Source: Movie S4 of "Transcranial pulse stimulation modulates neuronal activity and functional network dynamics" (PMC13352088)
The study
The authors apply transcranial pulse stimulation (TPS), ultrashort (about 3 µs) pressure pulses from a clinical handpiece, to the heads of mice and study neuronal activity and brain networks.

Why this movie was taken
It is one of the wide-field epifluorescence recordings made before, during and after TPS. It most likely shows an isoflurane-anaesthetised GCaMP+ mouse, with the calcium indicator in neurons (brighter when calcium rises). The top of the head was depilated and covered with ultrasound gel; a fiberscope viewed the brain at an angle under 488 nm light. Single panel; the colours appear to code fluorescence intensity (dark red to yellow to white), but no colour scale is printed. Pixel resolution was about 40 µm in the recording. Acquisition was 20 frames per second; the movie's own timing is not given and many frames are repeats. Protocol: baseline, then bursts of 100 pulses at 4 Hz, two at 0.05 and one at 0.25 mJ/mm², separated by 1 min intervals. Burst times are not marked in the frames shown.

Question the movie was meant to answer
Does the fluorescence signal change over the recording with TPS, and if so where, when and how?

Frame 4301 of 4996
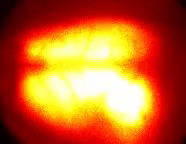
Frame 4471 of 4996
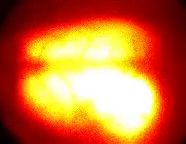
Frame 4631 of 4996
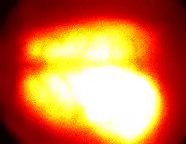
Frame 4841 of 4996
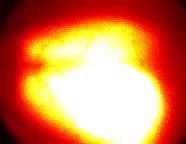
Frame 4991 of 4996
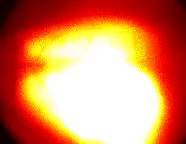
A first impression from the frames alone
One-sided, ordered expansion of very high calcium signal from a single small focus, resembling spreading depolarization. Frames: a faint focus (3934) becomes a distinct spot (3993), enlarges unevenly, saturates the display and moves forward as a continuous oblique front that is still advancing at the end. The earlier rises were brief, bilateral and reversible; this one is focal, lasting and largely confined to one side. Established knowledge: spreading depolarization travels through contiguous grey matter by potassium and glutamate release, brings large calcium entry, and usually stays in one hemisphere. Inference: the pattern fits it better than burst-suppression or brighter excitation light. A spreading seizure or focal injury with calcium overload remains possible. If pressure pulses set it off, part of any network effect measured afterwards could reflect depolarization and the depression that follows it, not ordinary neuromodulation.

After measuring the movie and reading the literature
Strong pressure pulses set off spreading depolarization
In two of the three recordings opened from mice carrying a calcium indicator, the strongest burst of pressure pulses was followed by a slow wave of very high calcium that rolled through one half of the brain, as the source paper itself reports and reads as spreading depolarization.

What cannot be tested comes first: no DC potential, potassium, blocker or sham accompanies these movies, the display saturates, and recording stops before recovery. The wave is seen; its electrical nature and its cause are inferred.

In the main movie a small spot at the back and side of the broader hemisphere brightens from about frame 3880 and grows into a front still moving at the end. Arrival is ordered with distance in 8 of 8 sectors after frame 4110 (overall rho 0.98). That window was chosen after earlier windows, contaminated by bilateral rises, gave only 0.22 and 0.63. Points ahead of the front also dim before they brighten, which a fixed source with glare would not do. Speed is 2.1-4.0 mm/min at the stated pixel size but could be nearly double if the movie was downsampled; published spreading depolarization runs at 2-6 mm/min.

The event repeats in 1 of 3 other movies. Supplement-4 shows it in the same quadrant, ordered in 6 of 8 sectors (rho 0.93 overall); the two sectors behind the focus are not. The indicator-negative control and supplement-2 give no front. Supplement-2 and -4 share a vessel pattern, so very probably one mouse had the wave in one recording and not in another. The high burst is thus not sufficient by itself, and causation rests on the timing of two events, both 12-14 s after it began.

Spreading depolarization is the best explanation. The source paper says so in its abstract and Results, counts it in two of five cases, and plots both traces in Fig. 1D. Pressure-evoked spreading depolarization is also known from laser shock waves in rats and skull impact in mice. The finding is real and already reported.

Two details I did not find in the parts of the paper read, each in one of the two event movies. In supplement-4 a patch darkens by about a quarter within 2 s of the high burst's start, and calcium rises at its rim about 12 s later; the main movie has only a patch that does not brighten. In the main movie a dark zone, up to 24% down, runs ahead of the front; supplement-4 lacks it at 5 of 5 distances. They might mean a local bleed, closed vessel, blood-volume change, bubble or gel shift. Fig. 2 histology concerns the dentate gyrus and does not settle this. Raw data, a calcium-insensitive channel and histology at the focus would.

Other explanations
1. Stationary bright source with scatter or saturation: under 3%. Against: ordered steep rises, and in the main movie a dip of up to 24% before the rise at 20-45 px. For: glare explains some late halo; supplement-4 has no dip.
2. Spreading focal seizure without SD: about 7%. For: focal start, calcium rise. Against: slow near-circular front, monotonic rise. Weak, since images update only about twice a second and the display saturates.
3. Local mechanical or vascular injury seeding the wave: a trigger, not an alternative to SD; about 30%. For: 1 of 2 event movies (supplement-4) shows a dark patch at burst onset, index 0.373 at 3601 to 0.276 at 3637, baseline SD 0.009, and the wave starts at its rim. Against: the main movie has no darkening (minimum -0.6%), only a small patch that fails to brighten; no cortical histology at the focus; a bubble, gel shift or blood volume would look alike; the authors cite earlier work without damage.
4. Excitation or coupling change: about 2%.

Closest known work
Nearest: PMC13352088, the source (opened): same movies, event and interpretation.
PMC3885400 (opened in passages): laser shock wave through the rat skull gives SD with a DC shift and a scattering wave at 2.0-2.4 mm/min, one hemisphere with the smaller source. Same: pressure pulse, slow wave. Differs: single far stronger pulse, rat, no calcium imaging.
PMC6893232 (opened in passages): closed-skull impact in mice, SD with a low-flow wave at 3.5 mm/min, microbleeds very rare. Differs: impact, flow and field potential.
PMC8044138 (opened, nothing used). PMC9769131 (search abstract only): focused shockwave with microbubbles, infrequent microscopic haemorrhage.
Left as new: only measurements (front speed, arrival order) and unexplained details at the focus, each in one movie.

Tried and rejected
Fixed source with scatter: rejected by ordered arrival and by the dip before the rise. Repeated or spliced frames: no two neighbouring kept frames (every ninth) identical. Threshold arrival at 0.15 and front searches from 3610 or 3780 in the main movie: contaminated by the bilateral rises; the later window was chosen after seeing this, so a check is a post hoc choice. Wave in the opposite hemisphere: not claimed. Dark patch at low bursts in supplement-4: none (-1.5%), against -23.5% at the high burst; this measure is unreliable in the main movie (-10% to -16% at low bursts) and the noisy control (-7% to -9%). Pre-front dip as a general feature: rejected, as supplement-4 shows none at 5 of 5 distances. Early band at 1810-1970 as a second SD: left undecided; ordered, but it also continues off the brain, so an optical change is possible.

